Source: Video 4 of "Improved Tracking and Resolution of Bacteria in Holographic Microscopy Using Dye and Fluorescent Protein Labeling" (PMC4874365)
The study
The authors use a custom off-axis digital holographic microscope (two 0.7 NA objectives, violet or blue laser) to image bacteria and a microalga, with and without dyes or a fluorescent protein, and test how labelling affects amplitude and phase images.

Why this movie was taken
It is the dyed half of a phase-image pair; Video 3 is apparently the undyed half. It shows live Vibrio alginolyticus, a motile marine bacterium about 1 × 2 µm with one polar flagellum, incubated with the protein dye NanoOrange, in motility medium at room temperature. Single panel. Grey level is reconstructed optical phase (related to cell thickness and refractive index difference from the medium), not fluorescence; the matching figure displays −pi to +pi. Illumination was probably 488 nm. The matching figure shows one reconstructed plane, with frames 0.14 s apart; the movie's own timing is not stated. No clock or scale bar. The file has no descriptive caption; identity comes from its number and the text.

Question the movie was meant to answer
How do dyed cells appear in phase images as they move in three dimensions, compared with undyed cells?

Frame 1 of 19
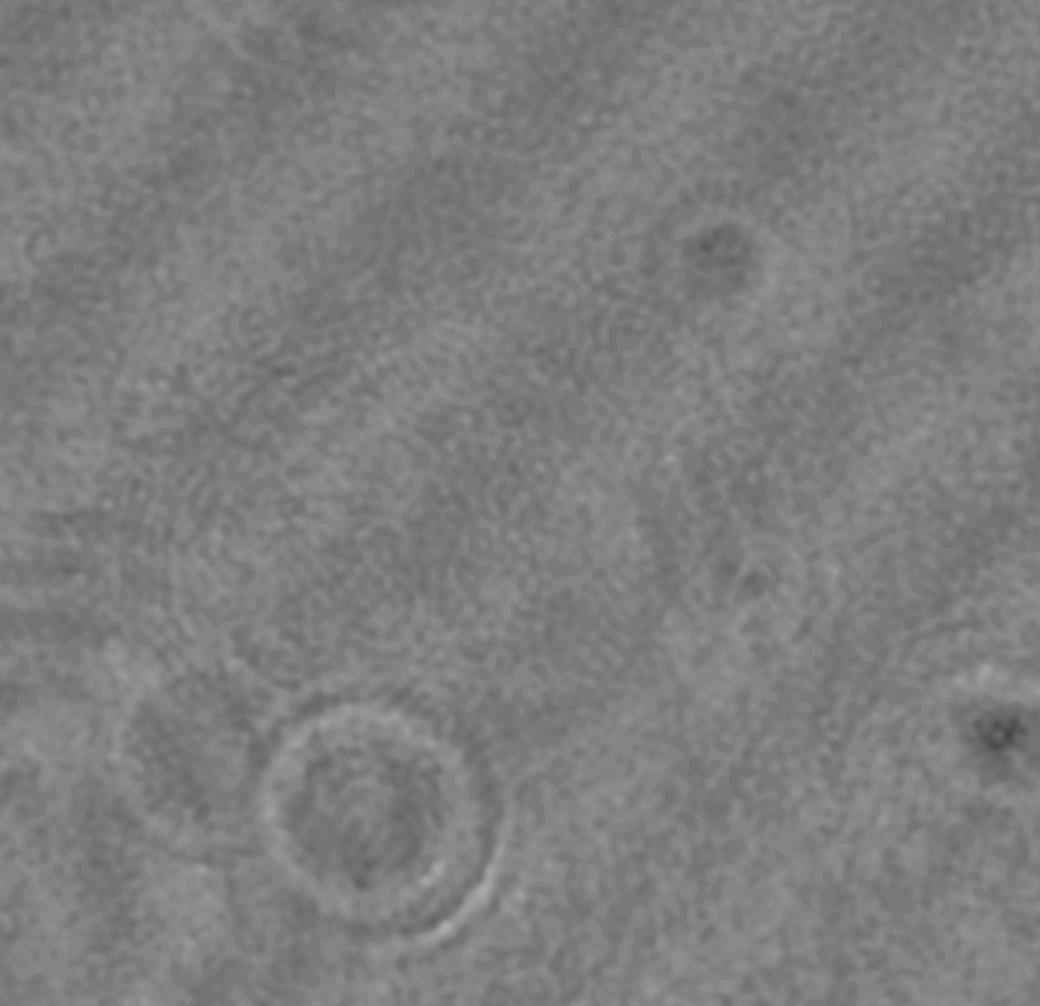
Vibrio alginolyticus swims by turning a single polar flagellum, a helical filament covered by a membrane sheath. In other work, its motor is powered by sodium ions flowing into the cell; counterclockwise rotation pushes the cell forward, clockwise pulls it backward, and a flick on resuming forward swimming reorients it. Cells therefore explore depth as well as the image plane.

NanoOrange binds hydrophobic parts of proteins, so it probably loads the cell envelope and any accessible cytoplasmic protein. Because it absorbs near 488 nm, bound dye could change the cell's refractive index at this wavelength, beyond the delay already produced by its dense protein and nucleic acid. The movie tests whether that makes swimming cells stand out in phase.

At this moment only a few bodies differ from the medium. The compact body near the right edge shifts phase most strongly and is probably a cell close to the reconstructed plane; a weaker one in the upper right and a faint pair below it may be cells slightly off it. The large ringed object at lower left is far wider than a bacterium should look beside these, so it is probably a body well out of focus, cell or debris. No flagellum is resolved, and swimming cannot be judged from one frame.

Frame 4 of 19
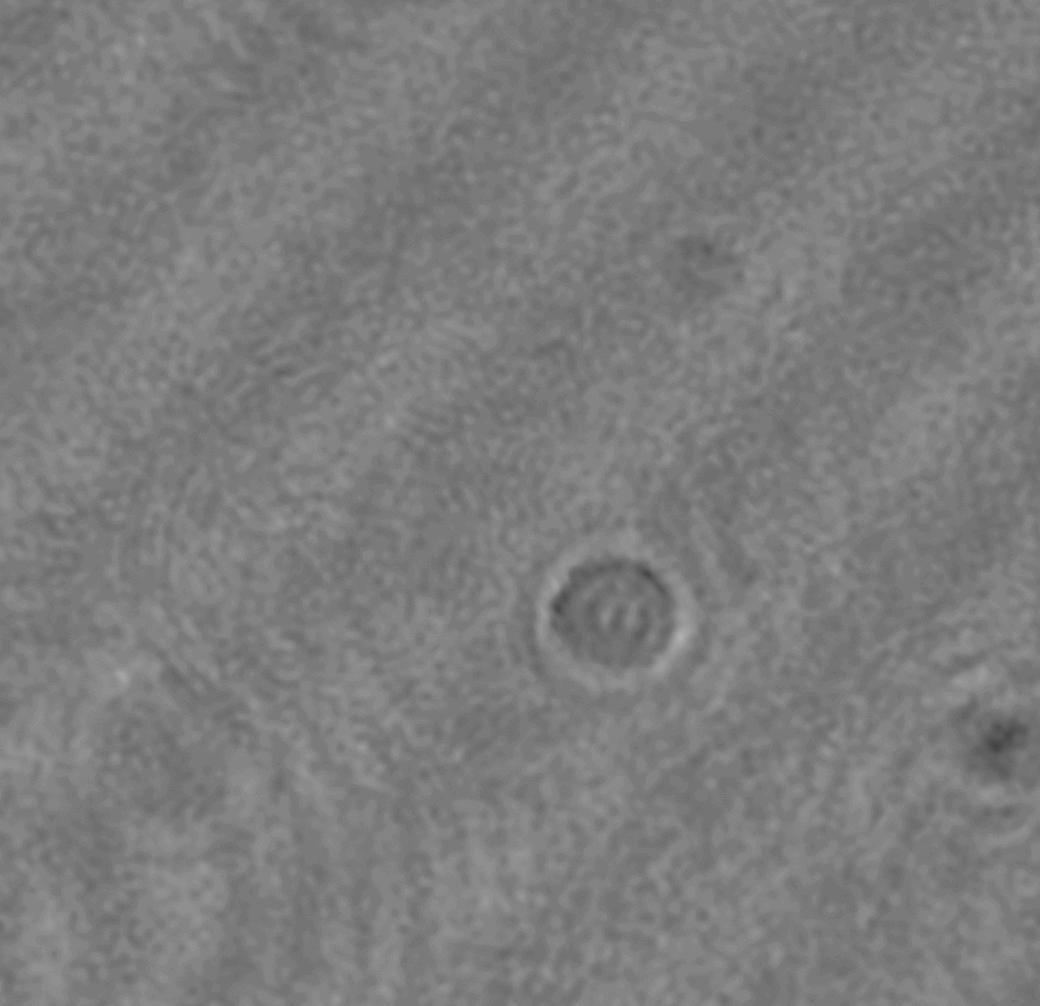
The ringed body is a swimming Vibrio, so the earlier "cell or debris" can be settled in favour of a cell. It runs toward the centre along a gently curving path in nearly equal steps, with no stop, reversal or flick. The other bodies barely shift, which argues against bulk flow, and Brownian motion would not hold such a steady course. The sodium-driven motor is therefore probably turning its flagellum in one sense throughout, and NanoOrange has not abolished motility. Whether the filament pushes or pulls cannot be told, since neither it nor the cell poles are resolved.

The swimmer is also changing depth. Its diffraction disc narrows steadily and darkens, as expected if it is approaching the reconstructed plane; the cell itself is not shrinking. The initially lopsided outer rings become more even, perhaps because the rod's tilt changes.

The cell at the right edge stays put, probably attached or non-motile, while the upper-right one fades with only slight displacement, perhaps drifting in depth.

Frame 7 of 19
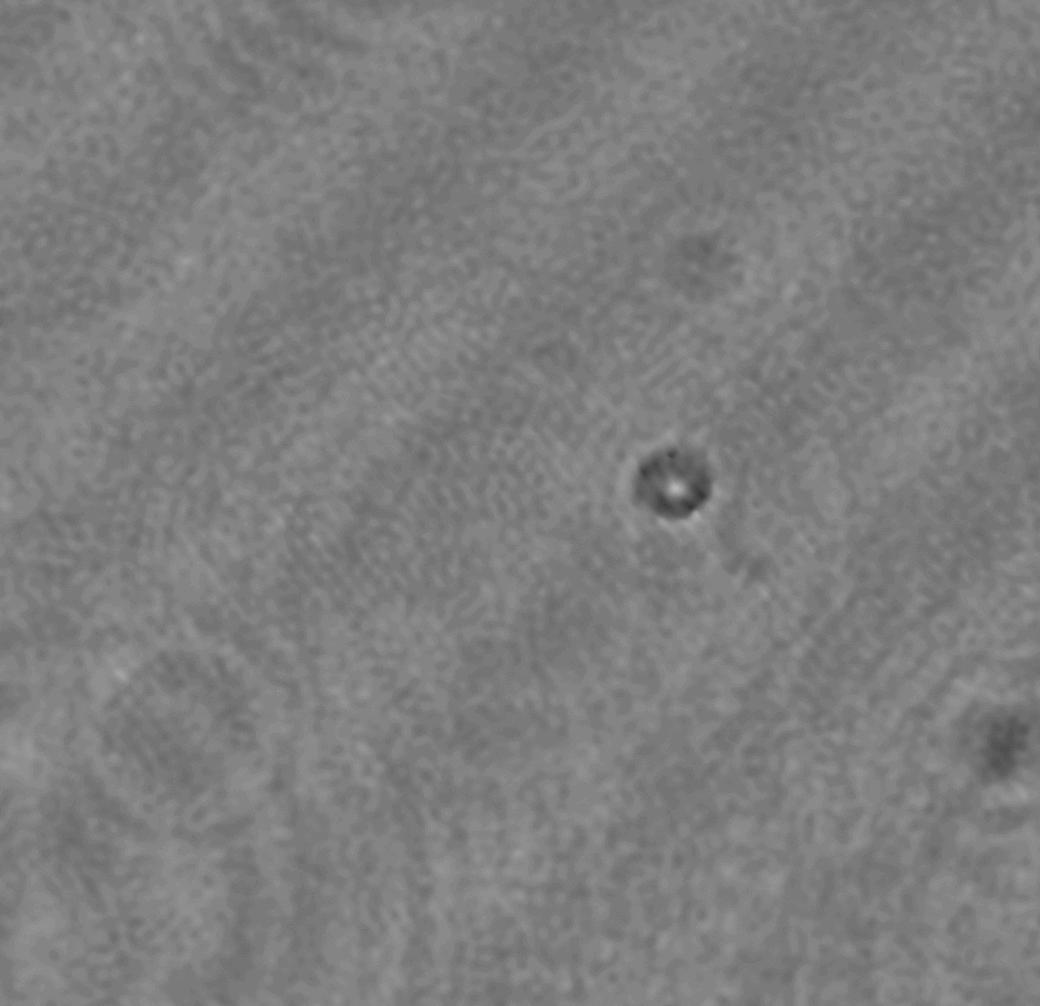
The swimmer continues its run and closes further on the reconstructed plane. Its path bends further in the same sense as before, by about 20°, then runs almost straight, roughly toward the stationary upper-right cell. There is no reversal or flick at the sampled moments, so the motor probably still turns in one sense. Its sideways step first falls to little more than half of the earlier ones, then partly recovers; a steeper path or a slower cell would both do this, and without a clock neither can be called a speed change.

Its diffraction disc again narrows and darkens, and the faint inner fringes give way to one bright central spot. That spot is probably light focused by the dense rod, rather than a nucleoid or a dye-rich patch. NanoOrange may strengthen the shift, but depth alone could explain the change.

The thin curved feature behind the swimmer was already there and has not followed it, so it is not the flagellum. The right-edge and upper-right cells stay in place, again arguing against flow. A second broad, faint ringed disc, present beside the swimmer's starting point since the first frame, keeps its size and nearly its place; it is perhaps another cell far out of focus.

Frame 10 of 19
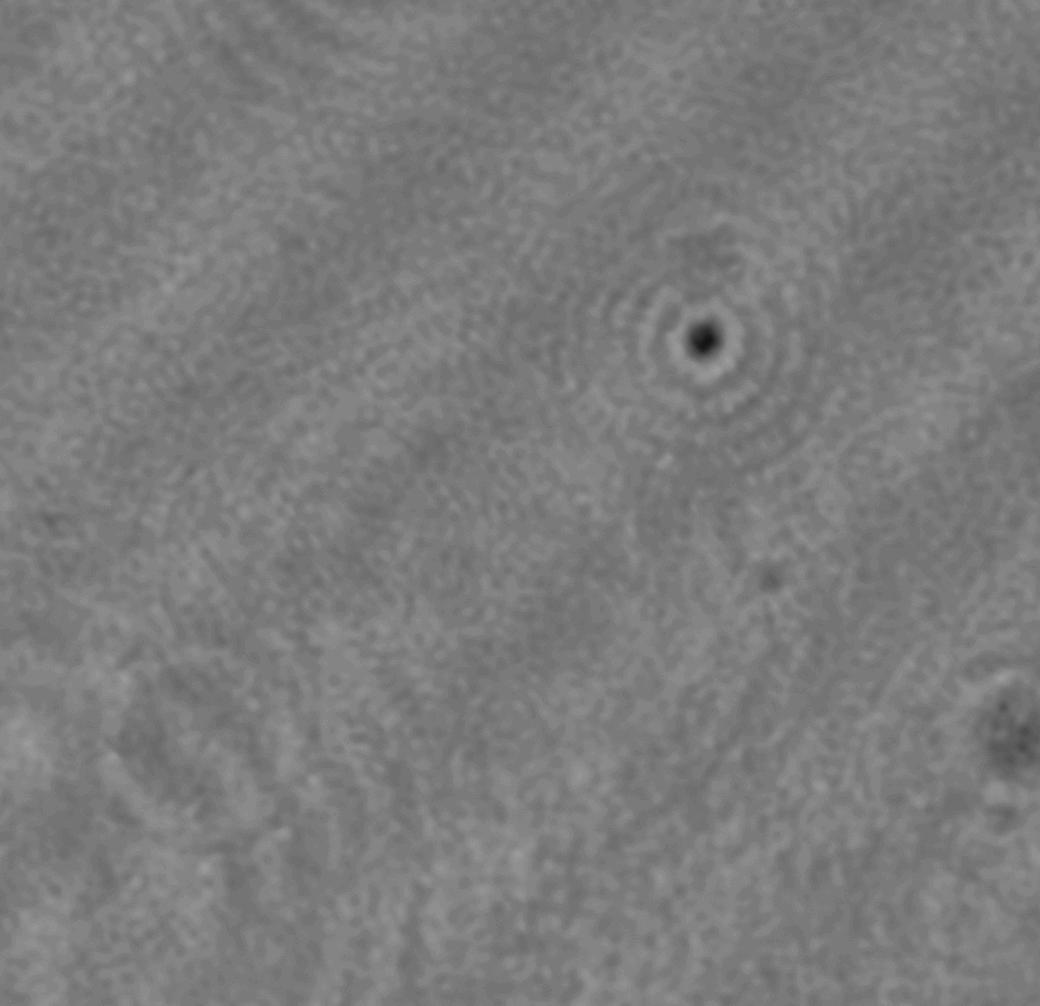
The swimmer keeps running and is now probably very near the reconstructed plane. It advances again without a reversal or flick at the sampled moments, still toward the faint upper-right cell and still bending gently in the same sense, which suggests the flagellar motor has not switched. Its diffraction disc first pales to a weak, mottled patch, then gives way to a compact, strongly phase-shifted core with concentric fringes. In the matching amplitude movie the same cell is brightest and looks like a short tilted rod when its phase patch is palest, so the paling is not the cell receding from the plane. NanoOrange loading would hardly fall and rise within so few frames, so depth, perhaps with some change in the rod's tilt, better explains the swing.

The faint cell ahead remains weak and diffuse and probably lies at another depth, so their approach in projection is not evidence of contact.

The right-edge cell broadens, weakens and shifts slightly toward the border of the field, which now cuts it. Rocking or a small depth change would fit, and a tethered cell is not excluded. The thin curved feature behind the swimmer has become a small spot, perhaps another cell or particle changing depth.

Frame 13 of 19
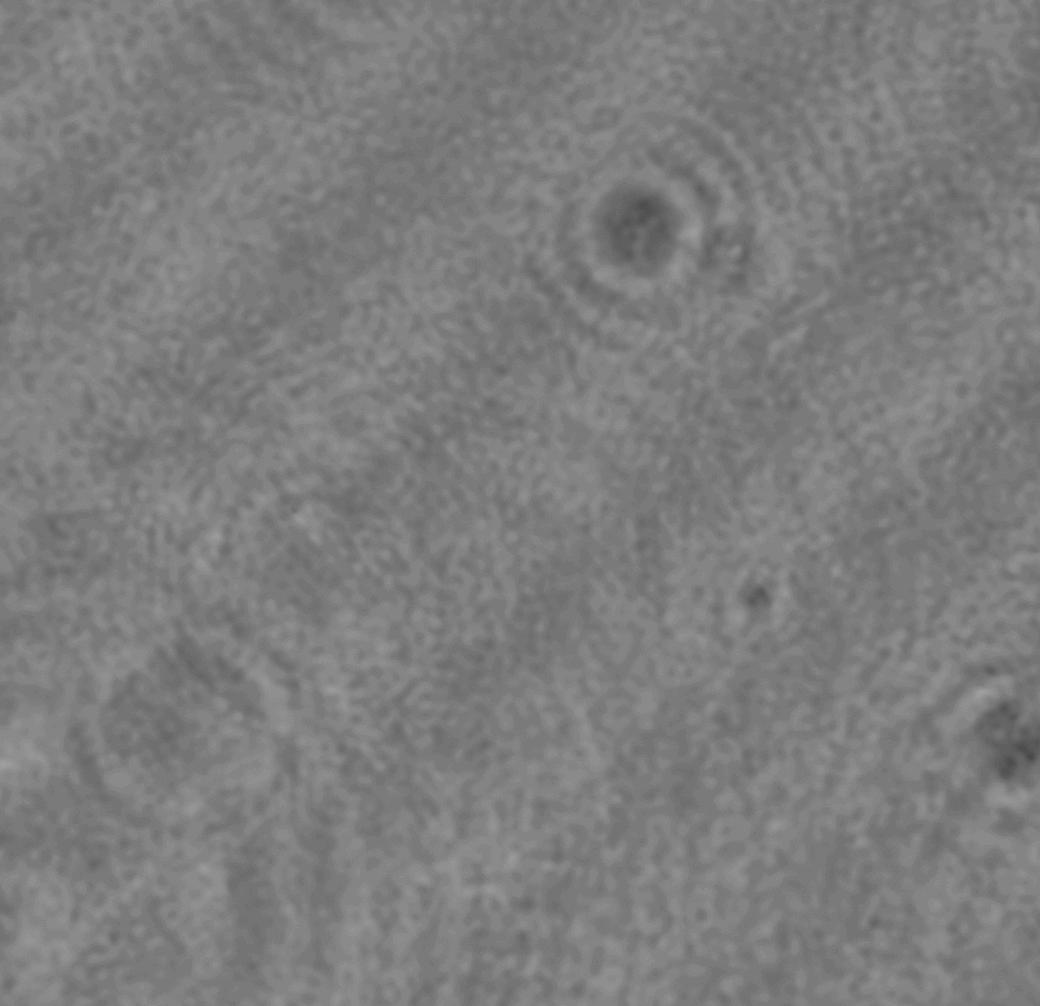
The swimmer keeps going and its gentle curve tightens sharply. It turns about 50° over the interval, in the same sense as its earlier bending, and so veers away from the faint upper-right cell, passing beside it in projection. The turn is spread over both sampled steps rather than falling at one kink, and the steps stay nearly equal with no backtracking. Curved or helical swimming with the motor turning in one sense therefore fits well. A brief reversal and flick between frames is not excluded; in other work a flick is over in about 10–20 ms (PMC4640873), which should turn the path within one step. Contact with the neighbour is not shown, since the two probably lie at different depths.

The swimmer also crosses the reconstructed plane and leaves it on the far side: its compact core spreads into a broad, weaker disc with wider fringes. In the matching amplitude movie the cell's centre flips from bright to dark during this interval, as expected for a transparent cell passing through focus. NanoOrange is unlikely to be escaping that fast, so dyed cells can lose much of their phase contrast through depth alone.

The right-edge cell barely moves. The small spot shifts only slightly, and the large ringed disc near the swimmer's start becomes clearer with a modest displacement, consistent with a distant body changing depth.

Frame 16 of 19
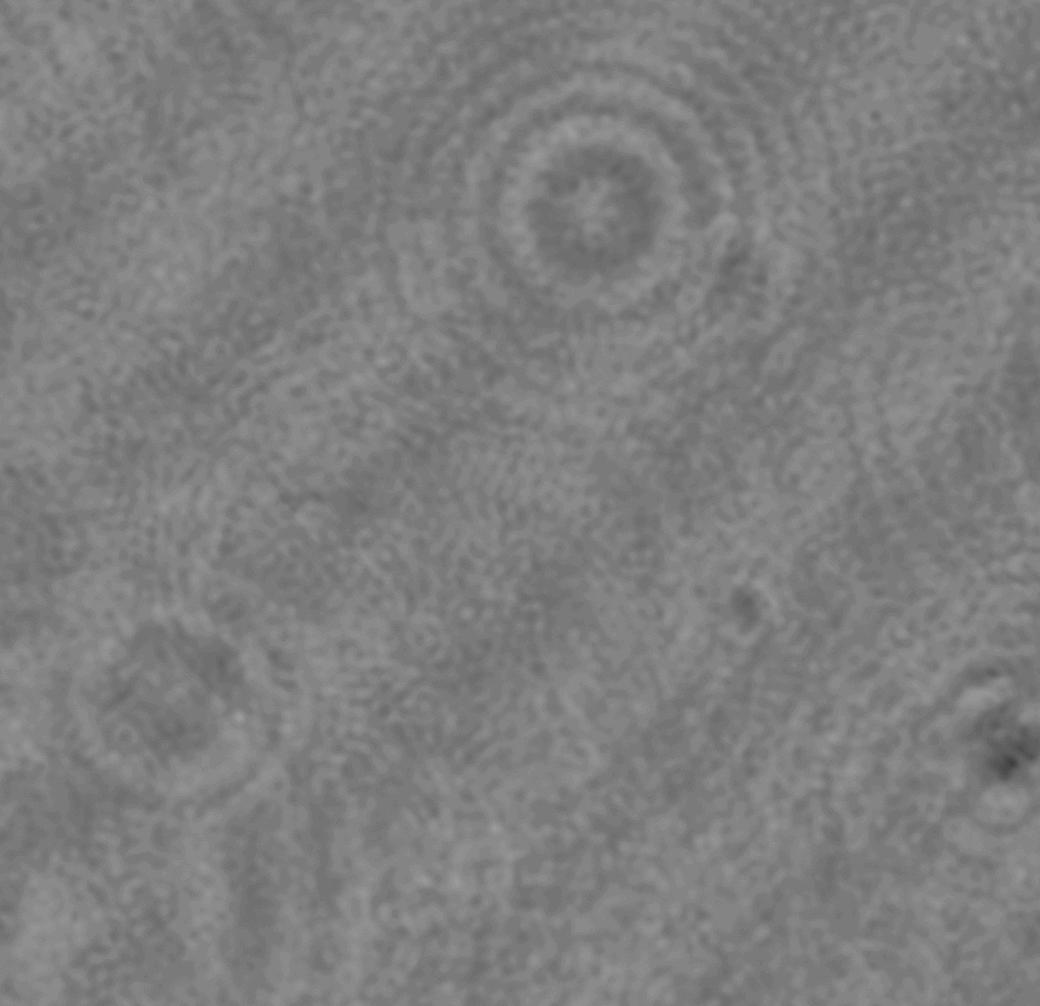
The swimmer now moves mainly in depth. It first continues away from the faint neighbour on its new heading with a shorter step, then makes only a small sideways shift that bends partly back, while its disc keeps widening and paling. Sideways steps fall about fourfold, yet the disc widens by nearly equal amounts. A stalled cell would also slow sideways, but its disc should stop spreading, so the flagellum is probably still driving it on a path steeply inclined to the image plane. The sharp turn has stopped; its small sideways wobble would suit helical swimming seen nearly end-on, though the shift is close to the uncertainty in locating so broad a disc. No clear backtracking along the original run is visible.

A bright centre reappears as the disc widens. This favours depth-dependent diffraction over an intracellular structure.

The large ringed disc near the swimmer's start narrows slightly and darkens with only modest displacement, so it may be a second cell approaching the plane. The small spot blurs and shifts slightly, perhaps by diffusion. The right-edge cell stays put and its core becomes more distinct, consistent with a tethered or non-motile cell.

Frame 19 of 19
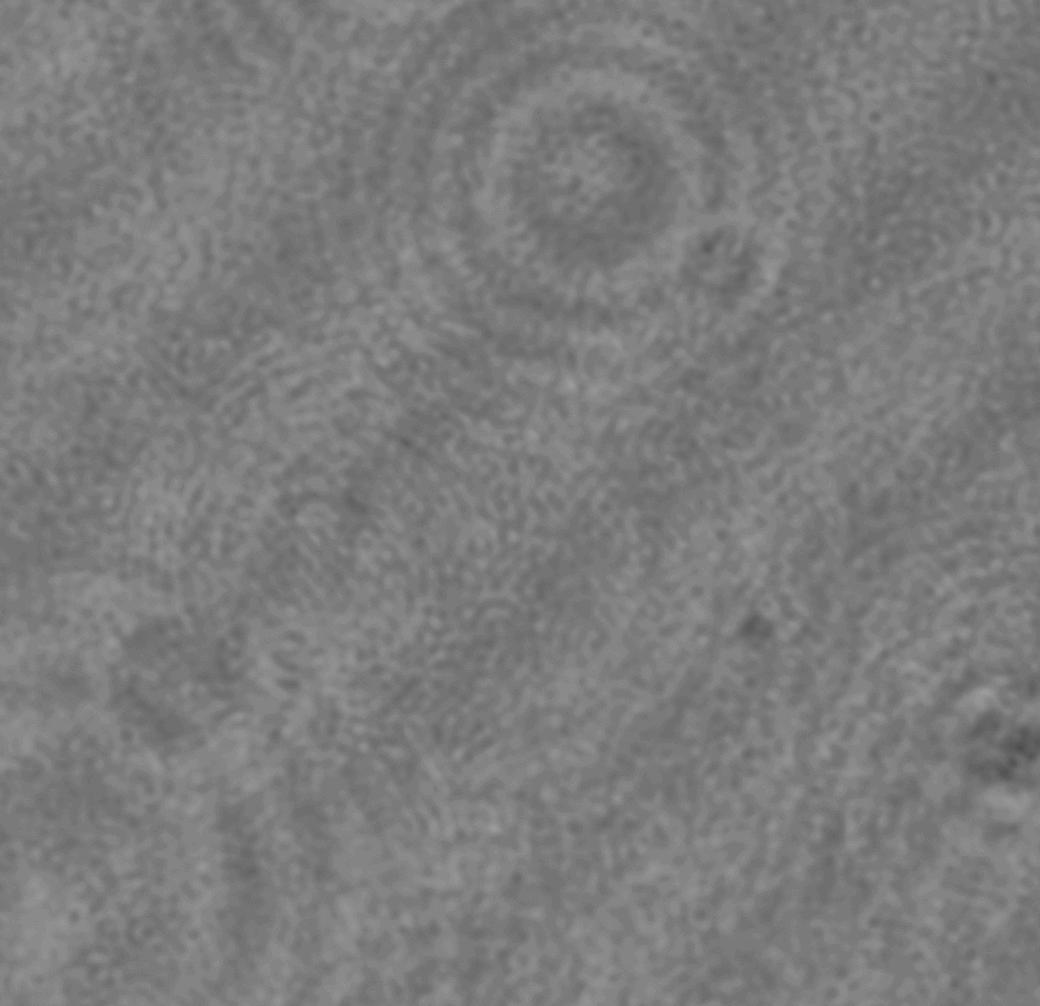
The swimmer keeps travelling away from the reconstructed plane: its disc widens and pales steadily while it shifts only a little sideways, now back toward the direction it held before its sharp turn. A stalled cell sinking or diffusing would hardly defocus this steadily, so the flagellum is probably still driving it on a steep path. The curve has therefore not continued, which suits a helical path better than a steady circle. No reversal is visible, and a flick at the turn is not excluded.

The faint neighbour now resolves into a small ringed disc with little displacement. It may be a slow or non-motile cell drifting in depth, although the swimmer's overlapping fringes may previously have hidden it. The ringed disc near the swimmer's start scarcely tightens; its ring pales while its centre is, if anything, darker, so a second cell approaching the plane remains only a possibility.

The small spot sharpens with only a short displacement, as diffusion would allow. The right-edge cell stays put but its core becomes mottled again, so its changing contrast is no guide to steady drift. Whether NanoOrange increases phase contrast needs the undyed comparison.

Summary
Vibrio alginolyticus* swims with one polar flagellum whose motor, in other work, runs on sodium influx (PMC10374538). Here one NanoOrange-treated cell swims through depth while its neighbours move at most about a tenth as far, two of them drifting in opposite directions, which argues against bulk flow. The movie's timing is not stated, and frames 5, 8, 11, 15 and 18 repeat the frame before, so events are given by frame and no speeds are claimed.

From frames 1 to 10 the cell runs toward the reconstructed plane on a gently curving course that bends about 50° in one sense. Its broad diffraction disc tightens into a small dark one by frame 7, passes through a pale, mottled stage at frame 9 and becomes a compact, dark core near the plane at frame 10. From frames 10 to 13 the curve tightens, turning about 50° more in the same sense, and the cell defocuses. Through frames 14 to 19 its disc widens and pales while sideways progress drops sharply, so it probably swims steeply in depth. It crossed the plane rather than turning back: in the matching amplitude movie its centre changes from bright to dark between frames 10 and 12, and discs of equal size have more outer fringes on departure than on approach. No reversal was sampled. NanoOrange has not abolished motility in this cell, but its motor and filament were never resolved.

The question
The movie answers partly. It shows how NanoOrange-treated cells look in phase: a swimmer is a wide, weak ringed disc away from the plane (frames 1, 16 and 19), a small dark ring with a bright centre when closer (frame 7), and a strong compact core with fringes near the plane (frame 10). Depth alone swings its contrast greatly, and weaker neighbours remain visible only as faint patches. In Video 3, apparently the undyed half, a swimmer at its darkest stands out about 20 times above the background variation, against about 18 times for the dyed swimmer here. The dyed core is about twice as deep in grey level, but its background also varies more than twice as much. This is no clear sign of a dye benefit, though it compares one cell each on grey scales that may differ. Undyed cells at matched depth, orientation and display scale are needed, with a measure of dye taken up.

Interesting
First, the swimmer's turn between about frames 10 and 13 continues an earlier bend in the same sense and spreads over two steps, without sampled backtracking. Curved or helical swimming fits better than a flick, which in other work takes about 10–20 ms (PMC4640873) and should show as one kink; an unsampled reversal and flick is not excluded. Faster holographic tracking with a fluorescently labelled sheath, repeated in mutants locked in one rotation sense, would separate these.

Second, the swimmer's sideways step falls at least fourfold from early to late in the movie while it keeps defocusing. A steeper path is likely, but slower swimming may contribute. Calibrated refocusing in every frame would give true three-dimensional speed; varying sodium would test the motor's part.

Third, the right-edge cell and the swimmer's upper-right neighbour change contrast while staying nearly in place; the neighbour fades, then recovers by frame 19, which argues against steady drift. They might be tethered cells rocking, but Brownian tilt or overlapping fringes fit too, and the field border cuts the right-edge cell. My confidence is low. Longer recordings with a reversible sodium-motor inhibitor such as phenamil, and with killed cells, would test this.

